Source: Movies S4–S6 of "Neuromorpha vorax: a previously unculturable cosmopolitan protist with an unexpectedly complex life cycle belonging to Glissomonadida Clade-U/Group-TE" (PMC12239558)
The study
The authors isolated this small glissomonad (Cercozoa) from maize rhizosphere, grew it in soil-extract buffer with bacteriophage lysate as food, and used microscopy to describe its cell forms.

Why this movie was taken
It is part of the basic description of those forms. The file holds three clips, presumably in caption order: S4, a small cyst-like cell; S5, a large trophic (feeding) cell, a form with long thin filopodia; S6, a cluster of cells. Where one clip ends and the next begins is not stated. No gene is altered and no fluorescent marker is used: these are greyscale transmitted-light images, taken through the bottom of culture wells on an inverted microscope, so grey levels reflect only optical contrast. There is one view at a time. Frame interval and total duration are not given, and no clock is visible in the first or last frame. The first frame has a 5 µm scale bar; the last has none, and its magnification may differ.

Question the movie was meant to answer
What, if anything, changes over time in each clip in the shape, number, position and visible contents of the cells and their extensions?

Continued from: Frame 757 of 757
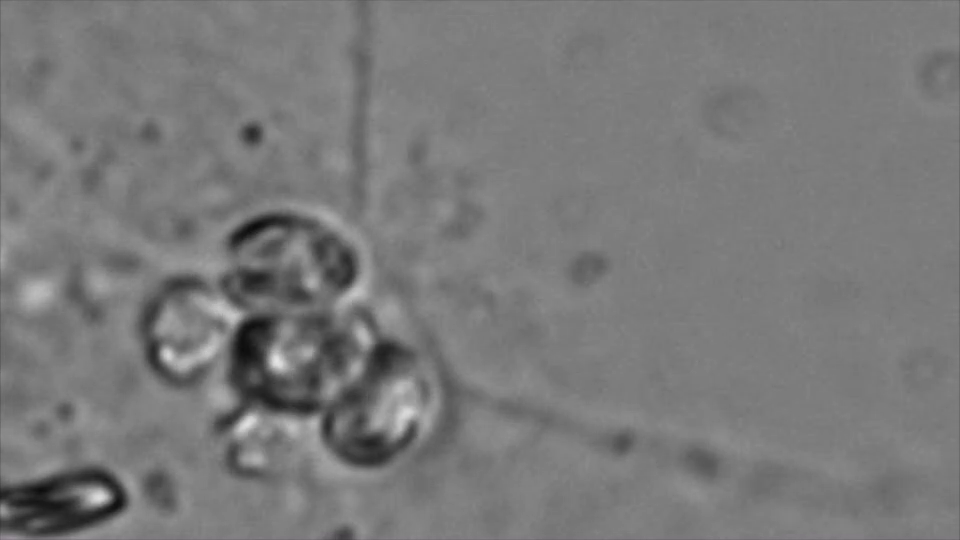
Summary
*Neuromorpha vorax* switches between compact, motile and anchored forms, and contact between cells recurs in all three clips. Real time is unknown for S4; the titles give 40× for S5 and 200× for S6, and the times below assume ordinary playback of about 30 frames per second.

In S4 (frames 1–233), two pressed bodies round up and part by frame 97, pause about 5 µm apart, then leave one after the other by frame 233. Paired processes at one end of each cell (frames 219–225) mark both as probable biflagellates. They are probably newly divided daughters, though division itself was not seen.

In S5 (frames 235–357, probably under three minutes), two touching trophic cells stay anchored, remodel the tips of branching filopodia, grow a new one, and carry beads inward along the longest. Stable shafts with changing, probably actin-driven ends would let them search without moving.

In S6 (frames 359–757, probably about 40 minutes), three cells leave one side of the cluster in turn, each flowing out through a narrow neck (frames 437–525, 551–599, 611–647), while a core stays put. About eight cells become six. The core's filopodia extend and repeatedly move thickenings toward the cells. No prey capture is visible.

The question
The movie answers this partly.

- S4, clear on outcome: The two bodies round up, separate, swing thin processes and disappear (frames 1, 97, 193–233). Frame 233 shows the particles but no cells or empty wall. A jump between frames 207 and 209 hides the release itself and its speed.
- S5, clear: Cell number, position and body shape hold, while filopodial tips extend, withdraw and fork, beads move inward, and granules rearrange (frames 235, 331, 357).
- S6, fairly clear: Three exits are visible, and a motile cell passes at frames 649–651. Cell number falls only from about eight to six because two bodies joined by a strand separate at frames 531–549, by division or by overlap with an arriving cell. Overlap and refocusing obscure identities.

The clips cannot show conversion between trophic forms, feeding, or the identity of vacuoles and nuclei.

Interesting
1. The "cyst-like" pair produces flagellates without a visible empty wall (frames 1–233). It may be a dividing or temporarily rounded stage rather than a walled cyst. Another clip from this paper, titled as a small trophic cell converting to a glider, also shows a rounded cell lose its branched processes and leave. Confidence is moderate, since a thin wall could be missed. Cell-wall stain, a DNA dye and tubulin labelling, with continuous imaging from before the pair forms, would test this.

2. Filopodia carry material toward the cells in both S5 and S6. Beads creep inward at about 2 µm per minute in S5, and in S6 successive thickenings slide in, one passing a fixed knot and reaching the cell side (frames 435–455, 707–737, 743–757). I am confident of the movement and direction, unsure of its nature: prey or cargo on retrograde actin flow, as described for particles on mammalian filopodia (PMC2518865), or membrane swellings. Fluorescent bacteria or phage, membrane dye, and actin or microtubule inhibitors would separate these.

3. Cells leave the cluster by a repeated outflow: the front rounds up outside while the rear shrinks to a ball and is drawn in (frames 437–647). This could be how adhering cells free themselves to become gliders. Confidence in the sequence is fairly high, in kinship low. Mixing differently labelled clonal lines and tracking every cell in three dimensions would tell.

